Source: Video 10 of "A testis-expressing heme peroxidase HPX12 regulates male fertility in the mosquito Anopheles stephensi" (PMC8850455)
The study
The authors inject young adult males with double-stranded RNA against HPX12, an antioxidant-family enzyme, or against bacterial LacZ as control. They then examine the male reproductive organ and its sperm, and the females mated with these males.

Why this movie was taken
The paper does not describe this video individually. It probably belongs to the live sperm recordings, in which a freshly dissected male reproductive organ is pressed gently under a coverslip to release sperm into saline and filmed through a 40x objective (400x). A cracked spermatheca from a mated female is also possible. Whether the sample is control, HPX12 knockdown, or both in succession is not stated. Transmitted light, with no fluorescent marker; the colours have no stated meaning. One upright panel shows part of the round microscope field; the blurred side bands and the InShot mark come from video editing. No clock or scale bar; frame interval unknown.

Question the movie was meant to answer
Do the sperm move, and if so, how and how much, and does this differ across the field or during the recording?

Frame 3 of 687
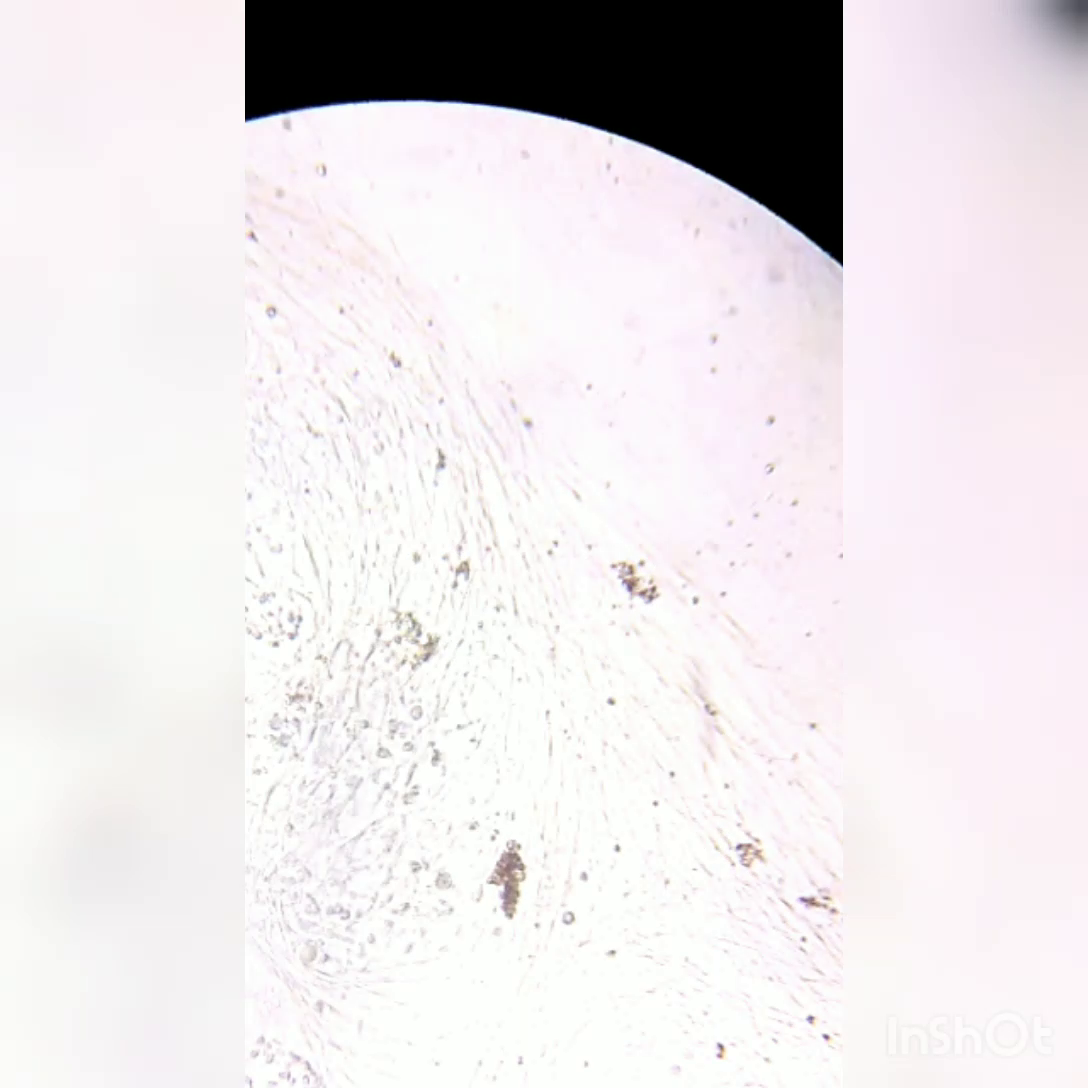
Spilled reproductive tissue, probably a pressed male tract, has released a dense mass of sperm into the saline. Each mosquito sperm is a thin filament, a needle-like nucleus ahead of a long flagellum whose dynein motors bend the axoneme using ATP. Two mitochondrial derivatives run along the tail, but whether they still respire in mosquito sperm is unsettled; in Culex, glycolysis, arginine phosphate and a purely elastic role for the derivatives have all been proposed [PMC9934393]. Sperm mature in bundles within testicular cysts, are stored in the seminal vesicles, and pass to the female with accessory-gland secretions. In other insects, seminal fluid and redox balance influence sperm motility and survival; silencing HPX12 tests whether this peroxidase helps protect that system, though this sample's treatment is unknown.

Many fine filaments lie side by side in sweeping, curved tracts, most likely sperm tails still grouped from their bundles or drawn into line by the outflow. Deeper in the mass they are more tangled and mixed with round bodies, which could be immature germ cells, gland cells or secretory droplets. The dark granular clumps are probably pigmented sheath or fat-body fragments. The saline beyond the mass holds scattered particles but no clearly resolved free sperm, so dispersal is limited so far. Alignment is not evidence of beating: a single frame cannot separate live from immotile sperm, and later frames must show filaments bending independently of fluid drift.

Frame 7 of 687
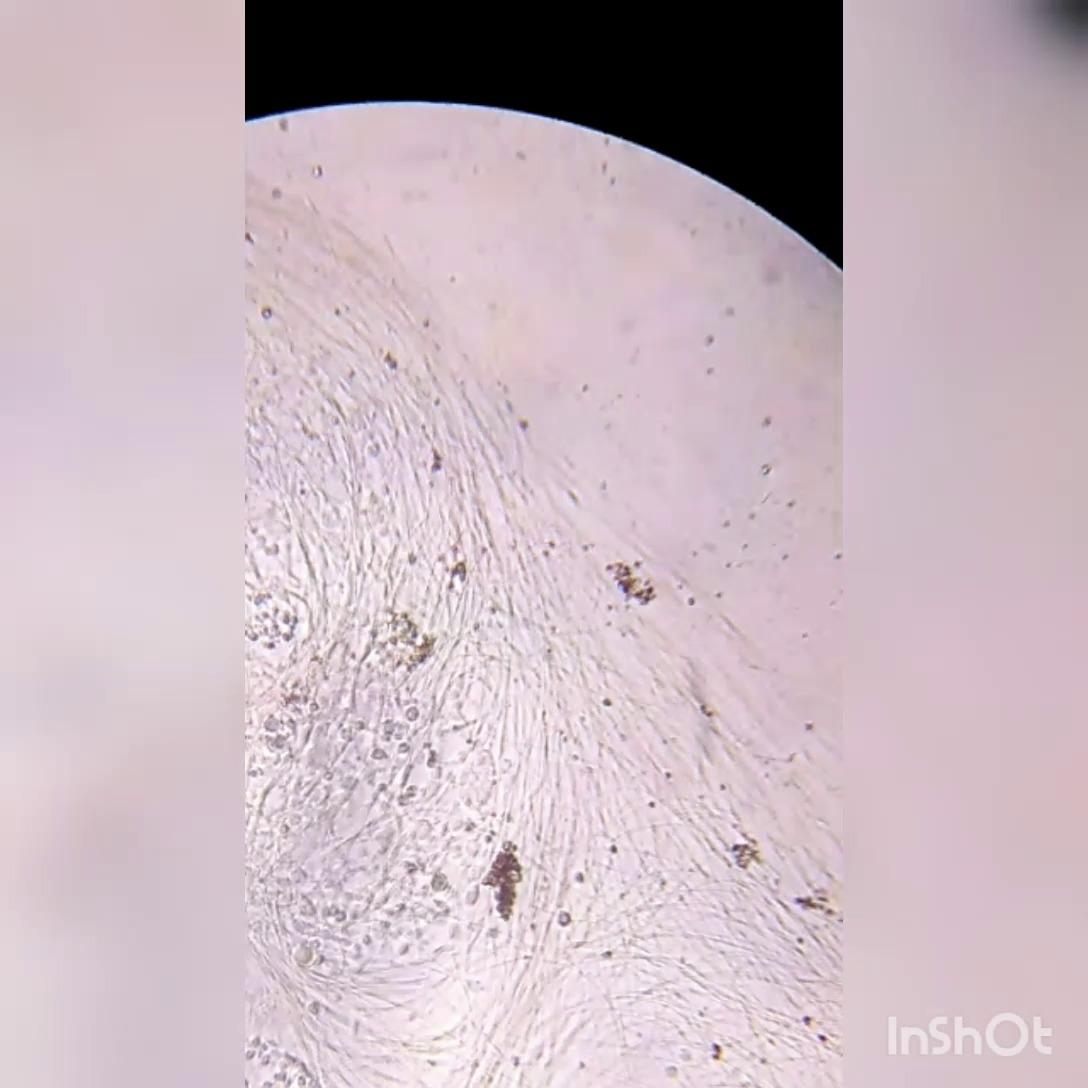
The sperm mass shows no event I can call movement over these four frames: the granular clumps, round bodies and free particles all shift together by the same tiny amount, which is stage or camera motion rather than swimming or outflow. The camera's exposure has settled, so tails that were washed out are now visible without having newly arrived.

Sperm are therefore packed more continuously than the first view suggested. Long tails run in parallel along the outer margin, then fan out and cross one another in the lower part of the mass, while round bodies remain concentrated in the tangled core. Such dense packing probably couples neighbouring tails mechanically, so live flagella here may show up as shared ripples along a tract rather than as individual swimmers. The saline outside still has no clearly resolved free sperm. Because so little time has passed, the lack of visible bending does not show that the sperm are immotile.

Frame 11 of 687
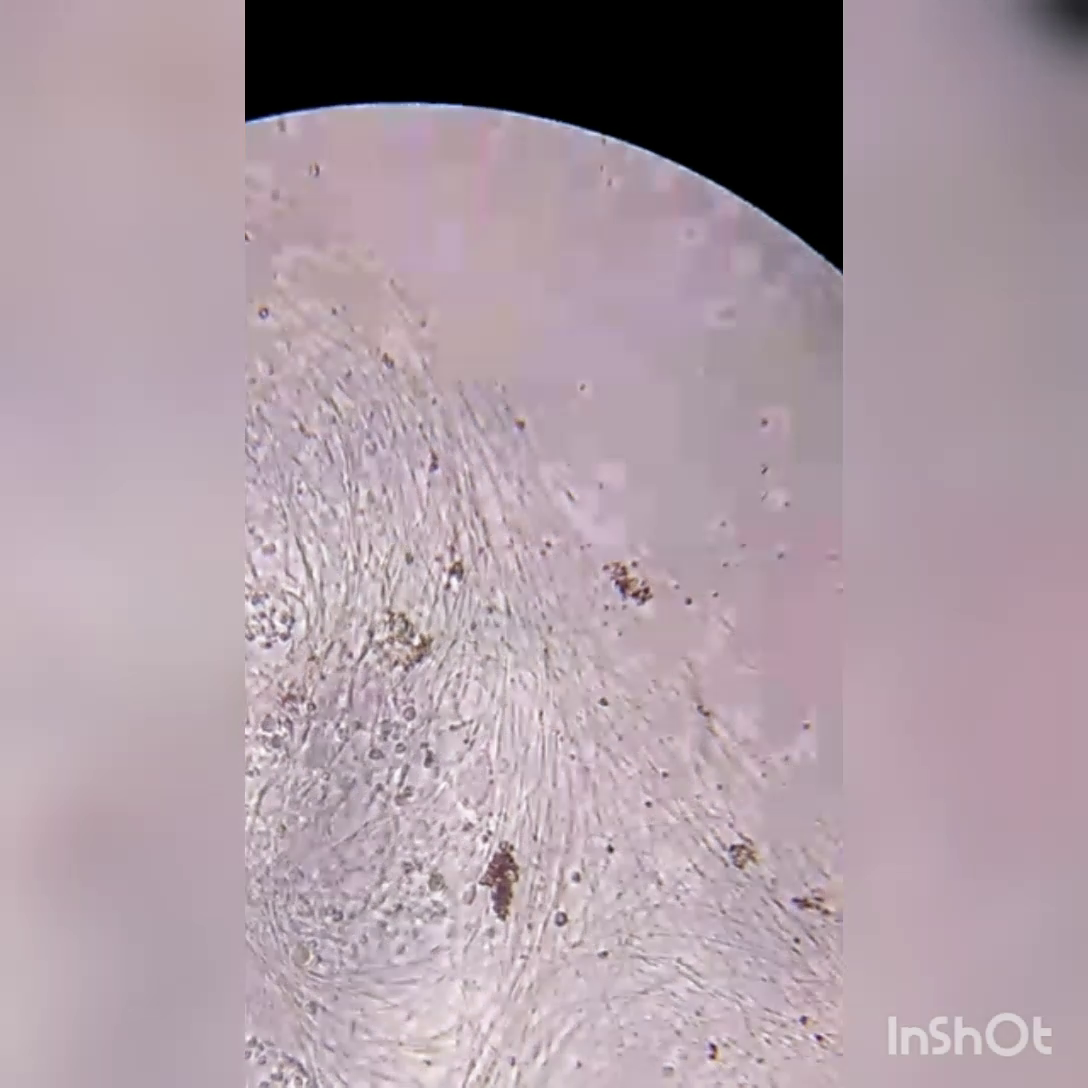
The sperm mass is holding together, with no resolvable swimming or dispersal. The pigmented clumps, round bodies and larger saline particles keep their spacing while shifting together by a hair, so the tissue is probably neither still flowing out of the tract nor visibly stirred by its flagella. Tails along the outer margin seem to vanish, but compression has smeared that low-contrast zone, so this is not sperm retracting or leaving.

In the better-resolved interior, the main tracts keep their course around the tangled core, and I see no bend travelling along them. That is weak evidence for quiescence: in Culex, activated sperm beat at roughly a few to tens of hertz, so at ordinary video rates four frames might cover less than one slow beat, and tightly packed tails could bend too little to see. Sperm here may be immotile, not yet activated or simply constrained, and nothing yet bears on HPX12.

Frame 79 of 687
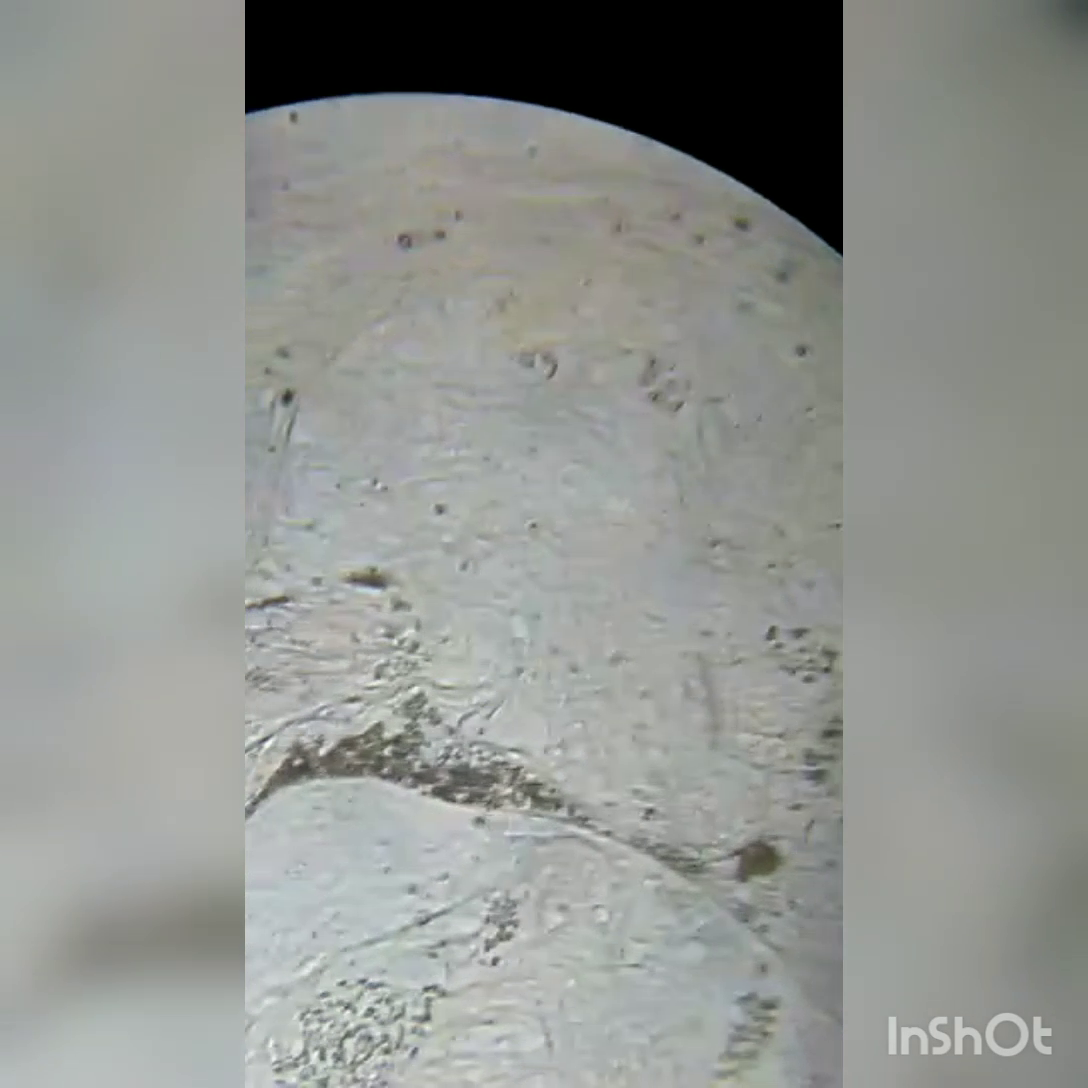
The tissue itself does not visibly rearrange. The preparation is carried sideways across the field in bursts, one around frames 41–47 and another around 55–70, bringing the neighbouring part of the organ into view. A rosette of round bodies and the pigmented clump beside it travel together and keep their spacing, as does the tangled core, so this is stage movement rather than sperm swimming or spilling out.

The newly revealed part is a smooth-edged, rounded lobe with dark granular cells lining its border and a stalked brown body at one end. It is probably an intact wall of the tract, such as testis, seminal vesicle or accessory gland, with adherent pigmented sheath or fat-body cells. That supports the earlier reading of the loose clumps as fragments of such tissue. Granular clusters and fine strands lie within or over the lobe; some strands may be tracheoles or sheath fibres rather than sperm tails.

Motion blur hides any small flagellar bends, so motility remains untested.

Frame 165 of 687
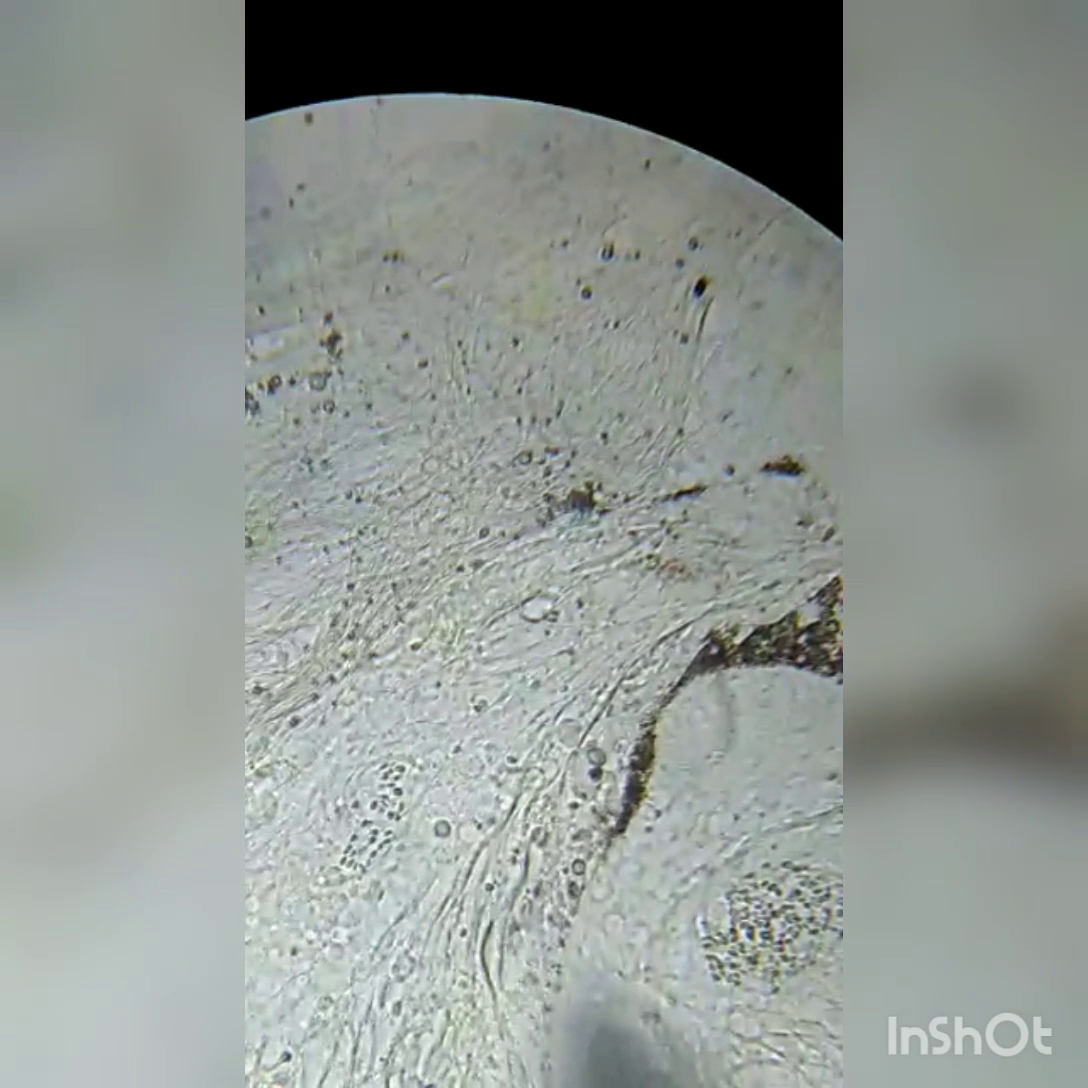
The sperm mass and neighbouring organ still show no movement of their own. The stage carries the preparation on past the lobe, sideways in steps with pauses and finally lengthwise, so the first mass leaves the view and a further field of sperm tracts on the lobe's other side comes in. During the pauses the main bundles, round cells and pigmented clumps keep their arrangement. One long strand tipped with a dark body keeps its shape and direction throughout, so it is being carried, not swimming.

Sharper focus now shows these tracts curving beside the rounded lobe and gathering into wavy bundles along its flank. Their fixed bends probably record packing or pressing, rather than beating. The dark granular border narrows into a strip that follows the lobe's edge, strengthening the case for a pigmented sheath. Compact clusters of dark granules inside and outside the lobe keep their form; they may be germ-cell cysts or granule-filled sheath or fat-body cells.

The pauses reveal no clear travelling bends, but fine beats within packed bundles would be hard to resolve here, so motility remains undecided.

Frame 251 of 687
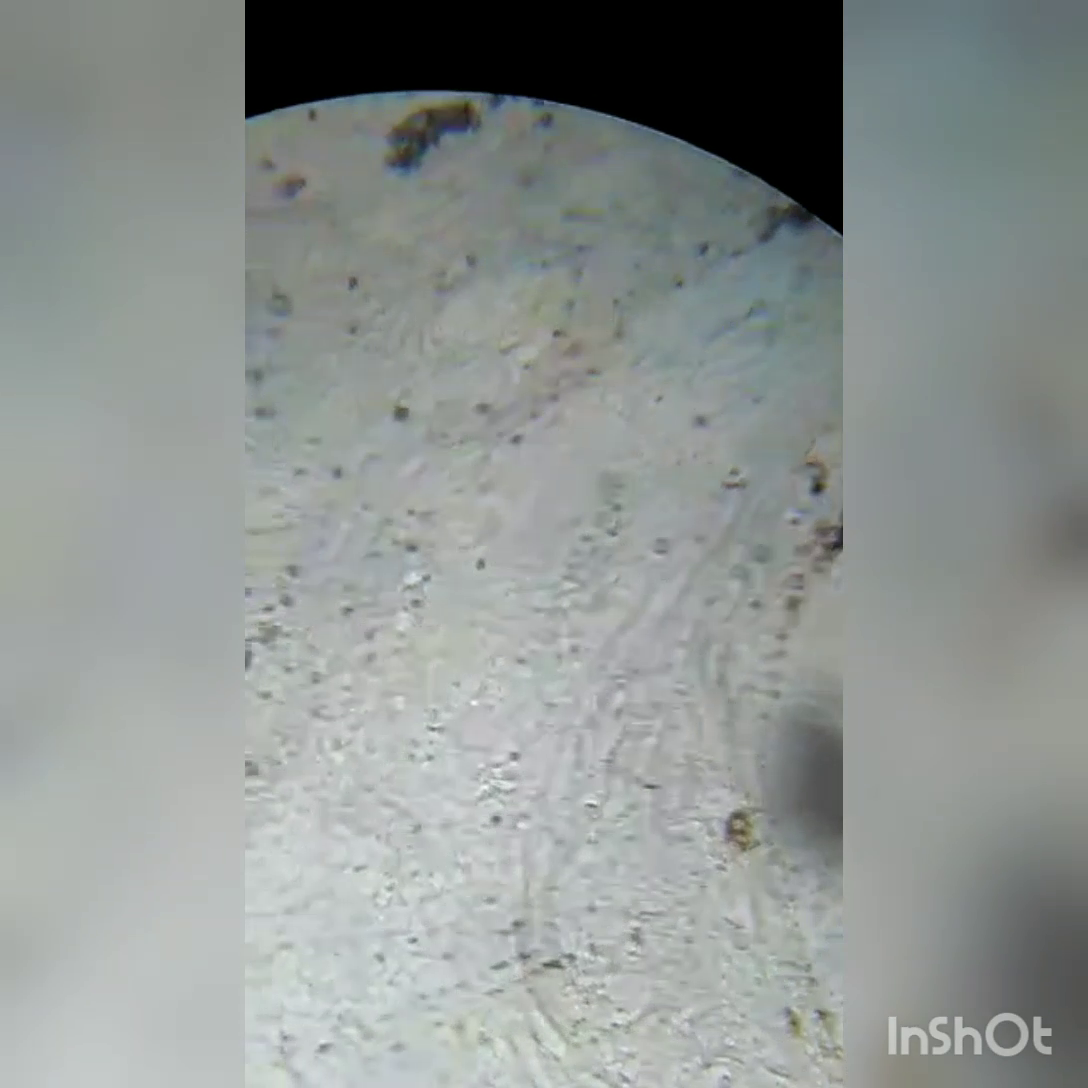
The sperm tracts and the lobe beside them keep their arrangement while the stage carries them, first lengthwise, then, after a pause, sideways. During that pause the tails along the lobe's flank and the strands inside it hold the same bends and crossings. This is the cleanest hint so far of little activity, though brief samples could miss fast or small beats.

The tail mass extends well past the lobe: the wavy bundles give way to a dense field of shorter-looking filament segments at mixed angles, probably tails dipping in and out of focus where bundles have loosened. Within the lobe, strands curve around and fan out beside the granular cluster. That makes a germ-cell cyst with associated sperm tails somewhat more plausible than tracheoles, but pressed tissue could overlap in this way.

The shadowy body travels with the tissue, so it probably lies in the preparation above or below the focal plane. The final sideways sweep blurs the filaments too much to judge motility.

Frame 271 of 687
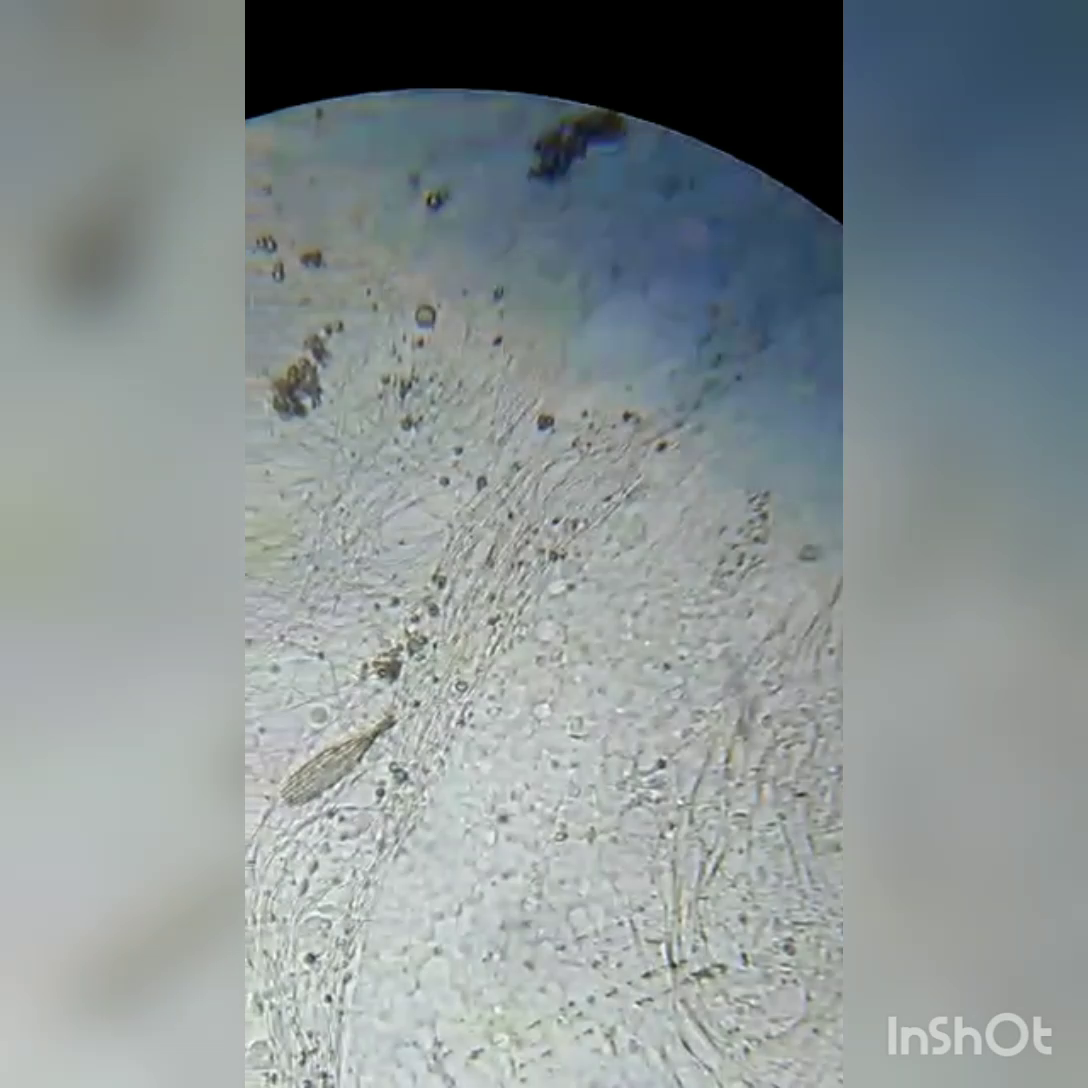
The sperm tails stay in place while the stage finishes its sideways move; once it nearly stops, the long tract, the fanned tails and the round bodies keep their spacing and creep together by the same small amount. In this sharper pause I see no travelling bend or independently gliding tail, which adds weak support for low activity, although a few frames could still miss fast or small beats.

One tract of long, nearly parallel tails separates a looser fan of crossing filaments from a zone rich in pale round bodies. Those bodies could be spermatocytes, round spermatids or secretory vesicles; their closeness to tail bundles would fit a pressed testis, but pressing may have mixed tissues.

The ridged, stalked, leaf-shaped body beside the tract is almost certainly a cuticular scale shed from the mosquito. It enters from beyond the tract, on the opposite side from the lobe, so it is a separate object from the stalked brown body at the lobe's border. Stray cuticle this close to the sperm shows that some material here came from outside the reproductive organ.

